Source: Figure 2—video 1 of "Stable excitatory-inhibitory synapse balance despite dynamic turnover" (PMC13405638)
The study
The authors film cultured primary hippocampal neurons from newborn mice for many hours and track fluorescently tagged pre- and postsynaptic proteins with custom software.

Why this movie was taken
To compare the same recording with and without software correction for microscope drift. The correction estimates the shift shared by the whole field and is meant to leave local movement untouched. Lentiviral reporters: HaloTag-Syb2 with JF646 dye (magenta, presynaptic), mClover3-Homer1c (green, excitatory postsynaptic), mTagBFP2 (blue, cell marker). Live confocal stacks of three planes, flattened, every 5 min for 15 h; culture age not stated for this movie. Layout: full-field corrected and uncorrected versions are shown in turn, then a zoomed region side by side, listed in the caption as corrected and uncorrected (left/right order presumed). The caption says corrected comes first, but the first supplied frame is labelled 'No Drift Correction'. A graph shows estimated drift per frame (µm). Full-field clock starts at 00:00. Scale bars 20 µm (full field) and 5 µm (zoom).

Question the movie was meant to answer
How do the whole field and the structures within it move over the recording, and how do the corrected and uncorrected versions compare?

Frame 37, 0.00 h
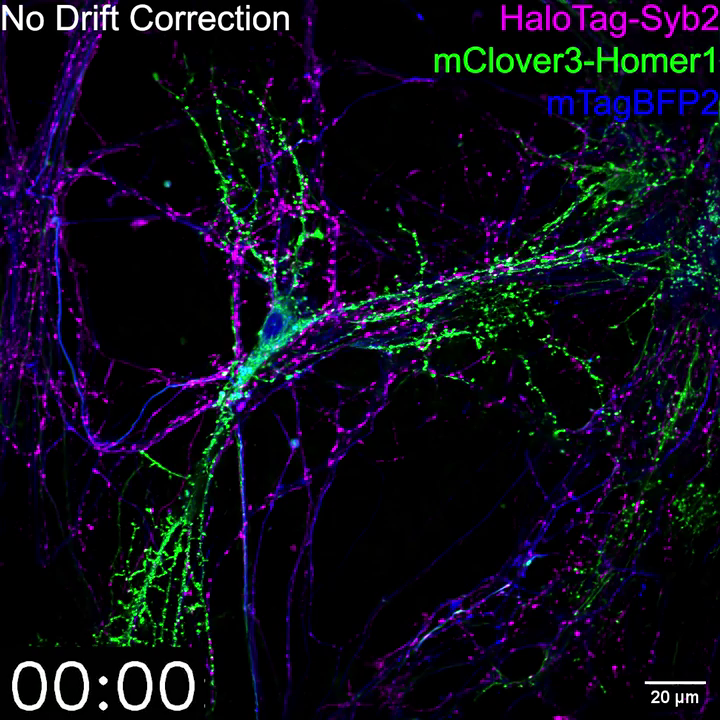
These are hippocampal neurons that have built a synaptic network in culture. Axons carry HaloTag-Syb2, a vesicle SNARE protein that drives transmitter release and gathers where vesicles cluster in boutons. Opposite them, Homer1c is a scaffold in the postsynaptic density, linking glutamate receptors to the spine's actin and signalling machinery. A synapse should therefore appear as a Syb2 spot beside a Homer1c spot, and in other work both sides gain and lose material over hours, while vesicle clusters also travel along axons.

The network already looks well differentiated. One neuron near the centre has a Homer1c-poor nucleus, Homer1c in its cytoplasm, and branching dendrites studded with Homer1c puncta, many probably in spines. Syb2 puncta dot thin axons and thick axon bundles, some running along these dendrites. Many puncta have no labelled partner, probably because not every neuron expresses both reporters; a flattened stack also means that overlap alone does not prove contact.

The experiment asks which movements belong to the neurons. Stage drift would carry every soma, axon and punctum together, whereas vesicle transport or a neurite pulling on its neighbours would shift structures relative to one another. This uncorrected starting frame sets the reference positions and shows no motion yet.

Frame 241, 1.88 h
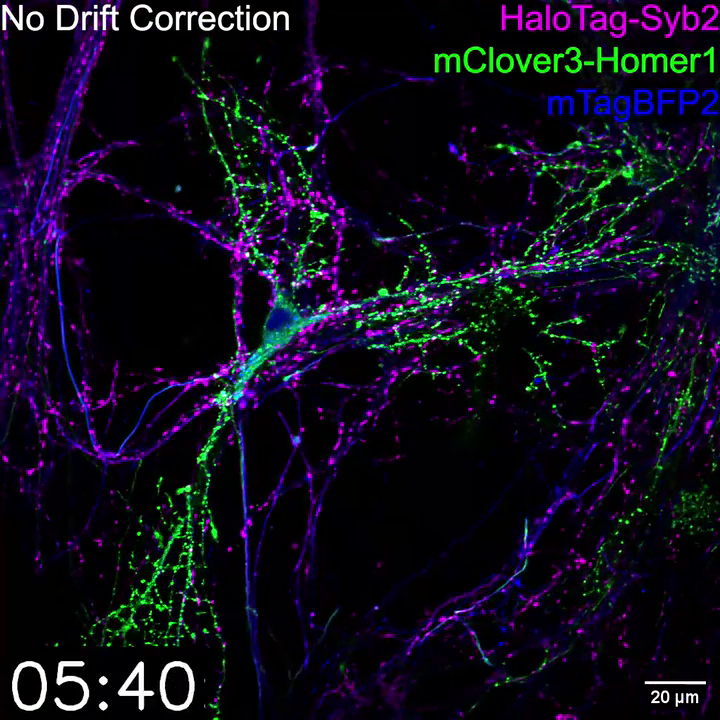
The neurites are remodelling around a soma that hardly moves, so on the clock's 5 h 40 min scale much of the displacement belongs to the cells. The curved axon bundle beside the central neuron sags by about 4 µm and the tips of the upper dendritic tuft draw together, while the soma shifts only about 2 µm, and the other way. Drift alone would carry them equally; probably tension and adhesion are changing along the neurites.

Some branches change quickly. A Homer1c-bearing side branch that reached from the lower dendrite toward that bundle loses its reach within the first hour and has withdrawn by about two hours, presumably through cytoskeletal collapse or lost adhesion. By about 2:30 an mTagBFP2-bearing process has come in above the main dendrites. Its broad, bright tip hesitates until about 4:00, then advances roughly 24 µm toward the central neuron by 5:40, the pause-and-run behaviour of a growth cone.

Dendrites and axons remain studded with Homer1c and Syb2 throughout, so synaptic material persists while its supports move. Individual synapses cannot be matched reliably at this spacing, so their turnover stays open.

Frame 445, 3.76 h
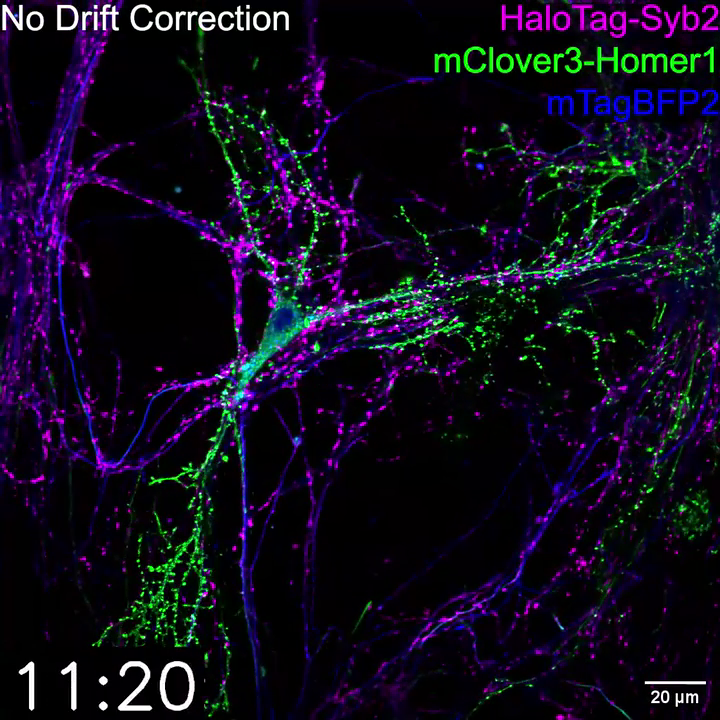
The lower dendrite is growing a new side branch toward the axon bundle, so the earlier withdrawal did not end its exploration. From a stub a few micrometres long, the Homer1c-bearing process lengthens to roughly 15 µm and forks. Its tip switches between pointed and fan-like shapes on the way, as expected if actin-driven protrusions repeatedly extend and collapse. Whether it arises from the old branch's site, or has formed a synapse, cannot be told.

The mTagBFP2-bearing growth cone above the main dendrites keeps going and arrives. By about 6:05 it is crossing the Syb2-bearing axon beside the soma, and by about 6:30 it has run in among the bases of the neuron's upper dendrites, where its bright front is lost. It leaves a thin mTagBFP2-bearing axon behind it that is still in place at 11:20, so this advance was kept; whether it made a synapse cannot be told.

Tension is probably still reshaping the supports. The axon bundle sags about 3 µm further into a sharper V and the dendrite's lower branches shift sideways, while the soma and the nearby axon junction move far less. One shared field shift cannot explain this. Homer1c and Syb2 puncta persist widely, although their individual identities remain unresolved.

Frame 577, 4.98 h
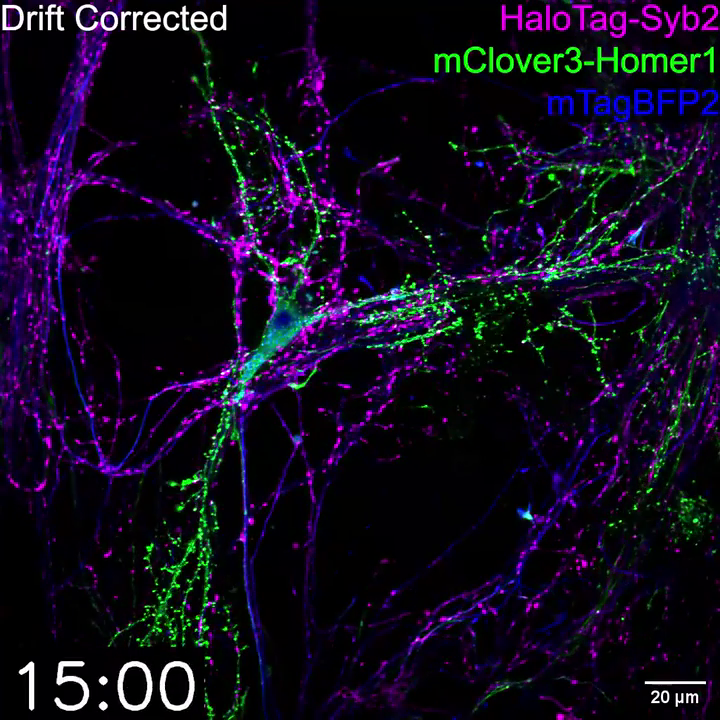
Axons and dendrites are both still exploring. Above the central soma, a Syb2-bearing tip extends more than 10 µm by about 13:45, broadens, then stalls, behaving like an axonal growth cone whose actin protrusion no longer produces net advance. A second tip, faintly labelled with mTagBFP2, behaves differently: from about 13:10 it travels roughly 30 µm in under two hours, passes beneath the stalled one and is still advancing at 15:00, probably a growth cone migrating at about 17 µm per hour.

Beneath the soma, a small Homer1c-rich knob lengthens into a stalk, flares into a foot at about 13:45 and ends up lying along neighbouring axons. It is probably a dendritic protrusion finding adhesive support; nothing shows that it has formed a synapse. The forked branch on the lower dendrite is now shorter and stubbier, so its reach was not stabilised. Compact mTagBFP2-bright bodies appear among the axons to the right by 14:25–15:00; growth cones, cell fragments or material entering focus are all possible.

The axon bundle settles only about another 1.5 µm while the soma stays nearly still, so this deformation is slowing. The last image already carries the corrected label, but it continues the uncorrected series without a jump, so the label probably arrives one frame early and says nothing yet about correction.

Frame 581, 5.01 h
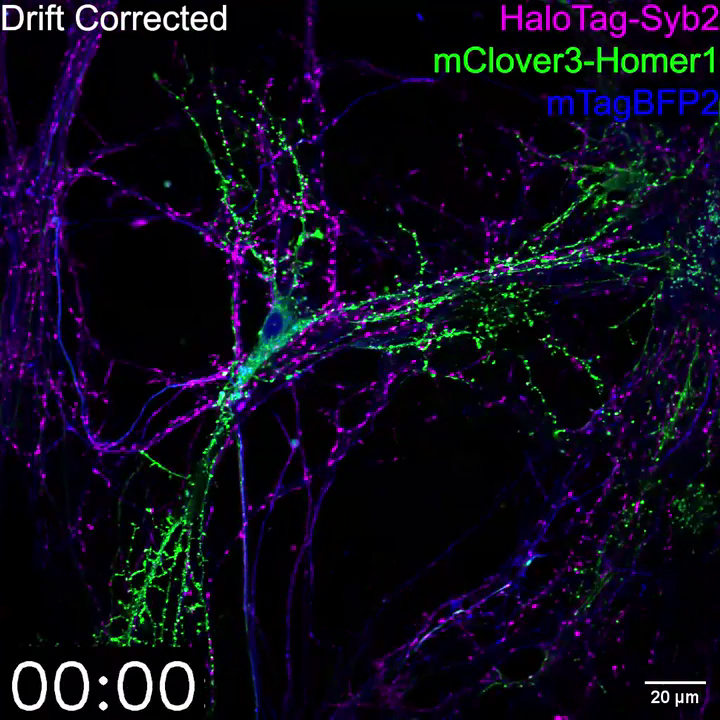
The recording has returned to its beginning, so the network has not rebuilt itself: the long side branch back beside the axon bundle is the 0 h state, not regrowth. Setting this start against the 15 h end shows the net remodelling. The bundle's bend ends roughly 8 µm lower and the right-hand dendrites about 5 µm lower, whereas the central soma lies 2–3 µm away in a slightly upward direction. No single shared shift gives opposite movements, so neurites must move relative to the soma, probably as tension, adhesion and growth change along them. In cultured olfactory axons, tension and axon–axon adhesion are known to compete and reshape whole networks in this way (PMC5478281).

The upper dendrites start as an open fan and end with their tips drawn together, while Syb2 and Homer1c puncta are plentiful at both times. A Homer1c-filled cell body at upper right is clear only at the start; migration, death or defocus could explain its loss.

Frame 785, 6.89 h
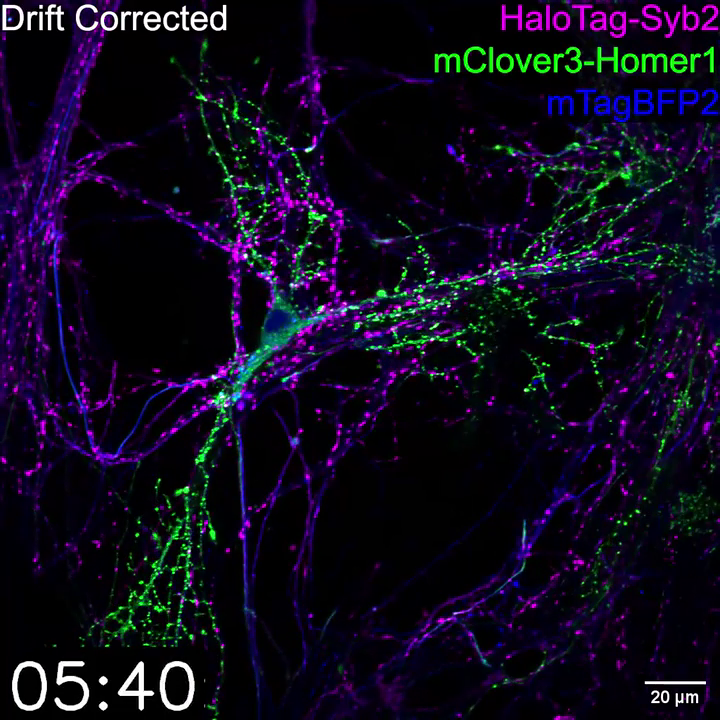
The same 5 h 40 min is replayed with drift correction, and the network still pulls itself into a new shape, so these deformations belong to the neurites. The axon bundle again sags about 4 µm and the tips of the upper dendritic tuft draw together, while the soma shifts only about 1 µm. The dendritic side branch loses its reach to the bundle by 1:00 and is a thick, flared stub by 1:55, again suggesting lost adhesion or cytoskeletal collapse.

Correction also leaves fast exploration intact. Above the main dendrites the mTagBFP2-bearing growth cone again runs toward the central neuron after about 4:00. At lower right, two mTagBFP2-bright tips share one axon bundle. The first waves between fan and spike shapes at the same place from 0:25 to about 2:45 without advancing, then fades. A second comes up along the bundle from about 1:50 and reaches the first one's base by 2:40; a process then emerges there, reaches about 20 µm toward the main dendrites by 3:45 and partly shortens by 5:40. They are probably a stalled growth cone and a follower whose advance into open ground was not stabilised.

The upper-right Homer1c-filled soma is already much fainter by 5:40, yet punctate dendrites persist around it, which favours movement or defocus over early death.

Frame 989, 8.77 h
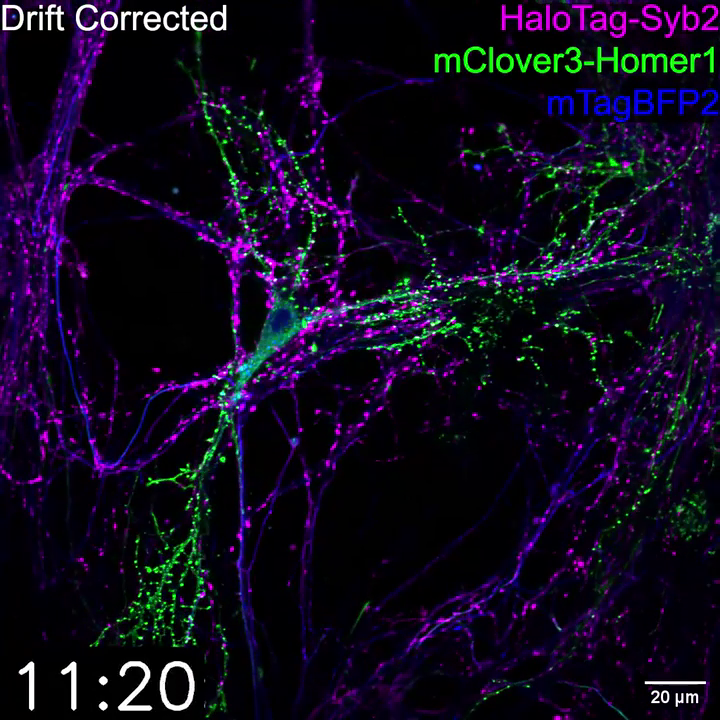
Drift correction leaves the lower dendrite's renewed search unchanged, so this branch growth belongs to the neuron. From a small knob at 5:40 the Homer1c-bearing process is a club by 7:35, a flared fork by 8:30, a thin spike at 9:30, a fan at 10:25 and a roughly 15 µm fork by 11:20. Such tip switching suggests repeated actin protrusion and collapse, with enough advance retained for net growth.

Two mTagBFP2-bearing growth cones meet opposite fates. The one above the main dendrites again crosses the Syb2-bearing axon near 6:05 and enters the bases of the upper dendrites by about 6:30, having come close to 40 µm in about two hours; its thin axon stays behind. The one at lower right draws back toward its bundle by 6:25, no longer projects by 6:40 and is indistinct by 7:35, so it has probably withdrawn.

Local forces probably keep acting too. The axon bundle's bend moves another 3–4 µm away from the soma, while the branch's base ends a few micrometres nearer to it; the soma and the axon crossing below it stay within about 1 µm. A rounded, Homer1c-speckled body at the right becomes clearer, perhaps a cell entering focus. Syb2 and Homer1c puncta persist widely.

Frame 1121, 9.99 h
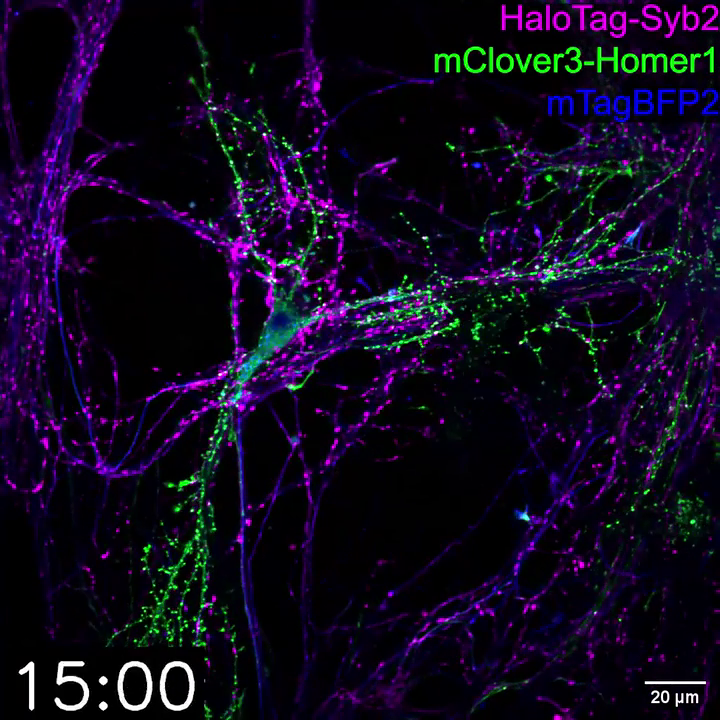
Growth cones keep probing as the corrected replay ends, so late exploration and its failures belong to the neurons. An mTagBFP2-bearing process comes in from the right by 11:40, and its tip advances roughly 24 µm in an hour to a Homer1c-studded branch under the main dendrites. The tip has faded by 13:10, while a thin arc remains at 15:00. This is probably a growth cone that shrank or left focus after laying down a slender axon; overlap with the dendrite does not show a synapse.

The Syb2-bearing tip above the soma, the faint mTagBFP2 tip that passes beneath it, the Homer1c-rich foot under the soma and the shortening of the lower dendrite's fork all recur with correction. A spiky mTagBFP2-bright body holds its place on the right-hand axons from about 14:20 while its spikes change shape, so it looks more like a growth cone than debris.

The axon bundle's bend shifts only another 1–2 µm while the soma stays put, so local pulling may continue but has slowed.

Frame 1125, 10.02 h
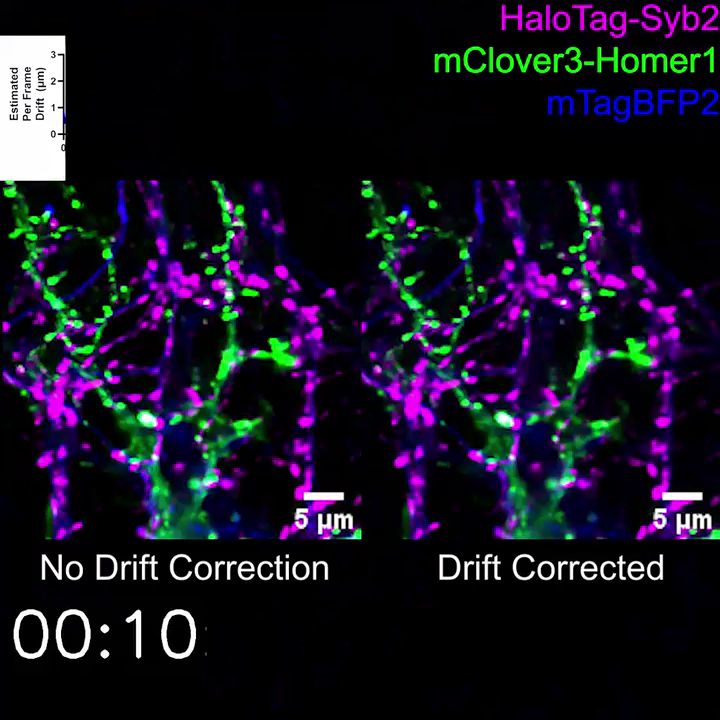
The replay returns to the start, now close up on the dendrites just above the soma, so nothing here continues from 15:00. Homer1c puncta flank the dendrite shafts, many on short protrusions that are probably spines, while Syb2 puncta line the axons crossing between them. A few Syb2 and Homer1c spots abut or overlap as candidate synapses, though most lack a visible partner.

One dendrite holds out a Homer1c-filled side process that swells beside a Syb2-bearing axon. Its end is compact at 0:05 and lobed at 0:10 while its base barely moves, consistent with actin-driven probing. Homer1c in the soma also becomes more visible between these frames, and the left dendrite's puncta look different. A focus shift is likelier than protein build-up in five minutes, and it could explain part of the lobing.

Corrected and uncorrected views match closely so far, so lateral drift explains little of these changes.

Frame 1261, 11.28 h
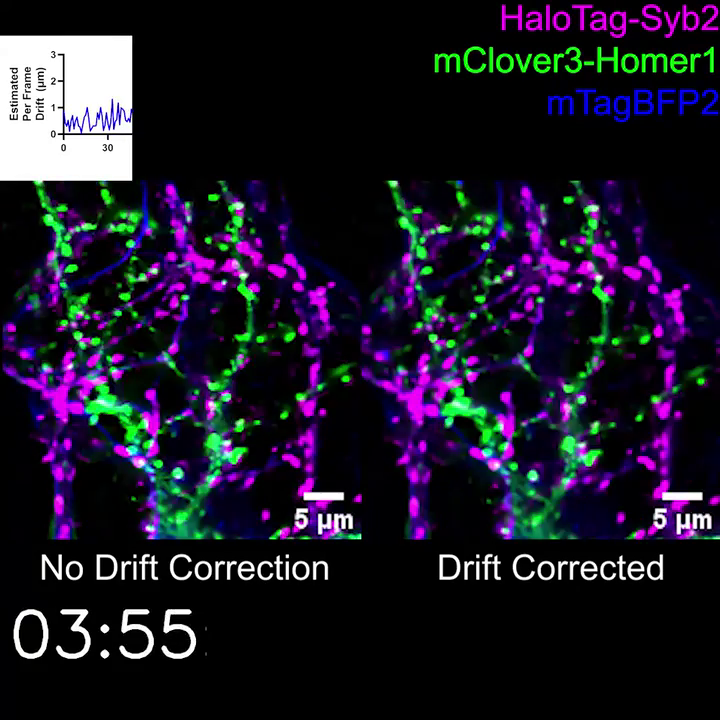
The dendrites keep one exploratory process flickering and build a second. On the right-hand dendrite, the flared, Homer1c-filled side process becomes a thin strand to the Syb2-bearing axon by 0:45 and a short, upward spike by 1:25. At 2:40 only a bead marks its place, but a short stalk is back by 2:55 and a beaded process reaches nearly to the axon again by 3:45. This fits a protrusion that keeps losing and regaining its reach, or a thin process that drops in and out of focus, and not a clean loss. Nearer the soma, a stub of about 6 µm slims and lengthens, crossing the Syb2-bearing axon on that side shortly after 2:00 and measuming roughly 17 µm or more by 2:40. It later looks beaded and patchy, so thinning, punctate Homer1c or loss of focus are all possible, and crossing is not a synapse.

The scaffold is also moving: the left dendrite and the mTagBFP2 axon beside it shift about 3–4 µm inward while the lower-left Syb2 bundle stays put, which favours local tension. Both views show this almost identically, so correction preserves it.

Homer1c around the soma turns from diffuse to clustered by 0:45, but focus may contribute.

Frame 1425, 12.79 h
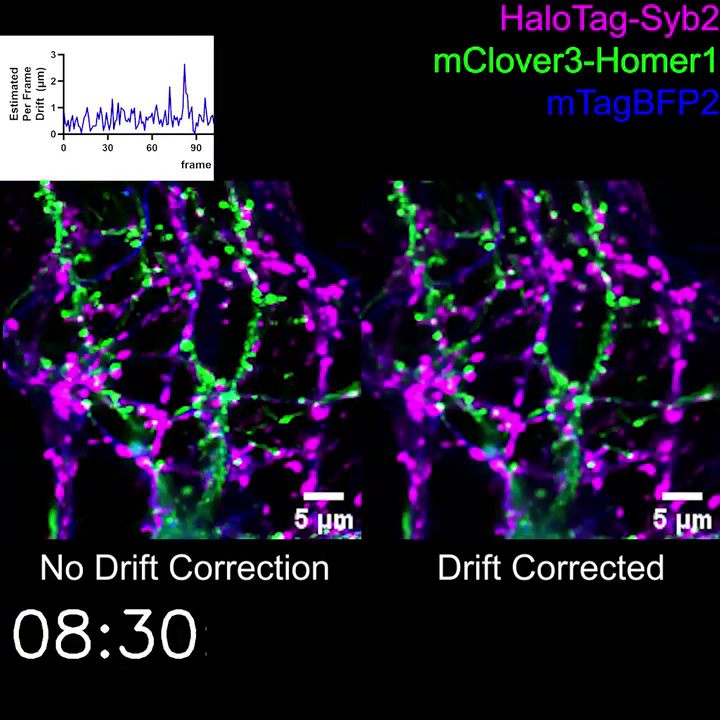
A Homer1c-filled swelling travels outward along the right-hand dendrite and gives rise to a side branch. It gathers near the soma at 4:35–4:45, pauses until about 5:15, then runs roughly 8 µm in 15 minutes and fans out sideways from the shaft at 5:50–6:05; a short protrusion remains there at 8:30. It can be followed from image to image, so separate flares or a focus change are unlikely. In young hippocampal neurons, growth-cone-like actin waves run along neurites at 2–3 µm per minute (PMC5741660); this could be a slower, halting relative at about 0.5 µm per minute.

An mTagBFP2-bearing growth cone meanwhile arrives from outside. It crosses the Syb2-bearing axon at about 6:05–6:10, covers some 15 µm in 20 minutes and reaches the right dendrite near its base by about 6:30. Its bright front disappears, leaving a thin mTagBFP2-bearing axon across the gap at 8:30.

A compact Homer1c-rich body also descends from the upper dendrites, about 14 µm between 6:25 and 7:00, and one settles beside the central axon by 7:45. By 8:30 a filled strand links it to the right dendrite's base. Both views show all this, so lateral drift did not create it: the graph peaks at 2.6 µm around 6:50, yet the field itself visibly jumps by only about 0.6 µm.

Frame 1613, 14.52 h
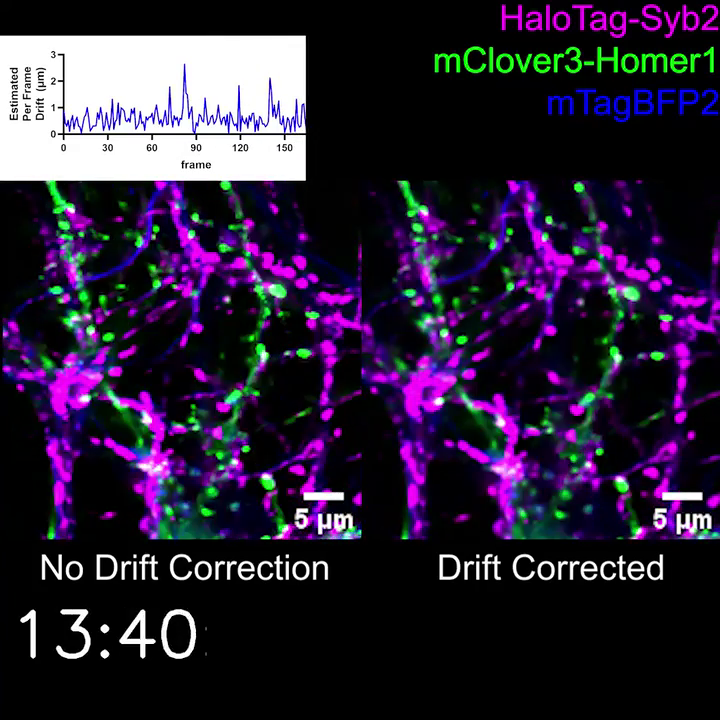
The dendrites keep sampling nearby axons and give up most of what they build. The Homer1c-filled strand linking the right dendrite's base to the mTagBFP2 axon is largely gone by 9:20. Ten minutes later a Homer1c-rich rod stands between the two dendrite bases and lengthens to about 8 µm toward the soma by 9:40, then breaks up by 10:25; it could be the same protrusion redirected or a new one. The long branch that crossed the right-hand Syb2 axon fades into beads by 13:40. The dendrite meanwhile holds a thin, knobbed process out to that axon at 10:15 and lacks it by 11:05; another reaches out lower down at 12:50, leaving a Homer1c spot about 5 µm from the shaft by 13:40. Brief contacts that win no stable adhesion would explain this, though focus loss could hide thin links.

Other protrusions emerge late. Homer1c fills a 2 µm swelling beside the upper shaft, and near the soma a flare at 12:50 becomes a knob on a stalk. Whether either becomes a spine or branch is open.

The lower mTagBFP2 axon sweeps left, perhaps released by the lost strand. Both views agree despite estimated drift peaks near 2 µm.

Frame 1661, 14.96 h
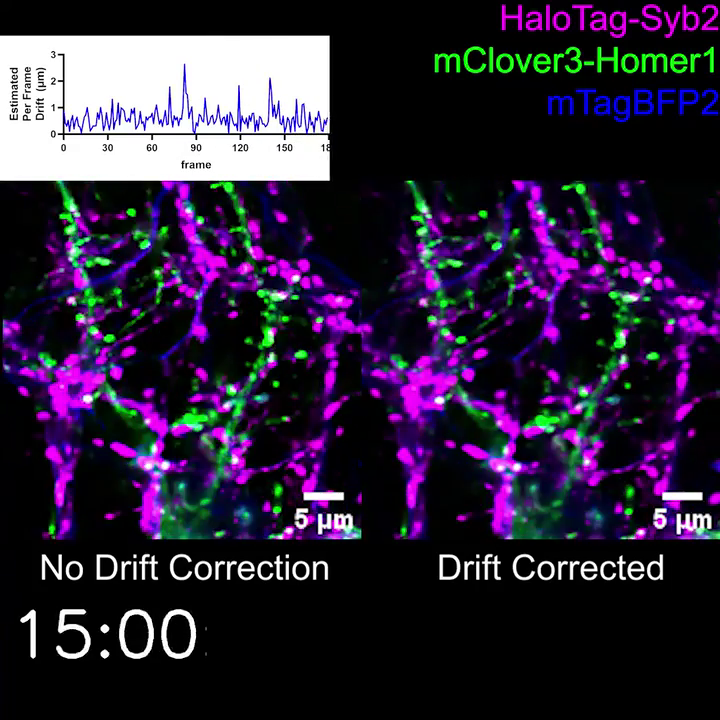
The dendrites keep testing nearby axons and dropping most of what they build. Between the right dendrite's base and the Syb2-bearing axon beside the soma, Homer1c fills a growing cluster from about 14:10, a bright, lobed patch several micrometres across by 15:00. It is probably another actin-driven protrusion on the ground that earlier strands explored.

The late protrusions I left open mostly do not consolidate. The 2 µm swelling on the upper shaft stays bright until about 14:20, then gives way to smaller puncta, and the stalked knob near the soma fades into separate pieces. The shaft looks beaded at 14:50, smoother at 14:55 and beaded again at 15:00; Homer1c is unlikely to rearrange and return that fast along a whole shaft, so focus is the likelier cause, and the soma's texture shifts too. The Homer1c spot 5 µm from the shaft persists, with a thin link to it visible in some images, and no proof of a synapse.

The main dendrites and axons move little. Both views show the same outcome, so local remodelling survives correction.

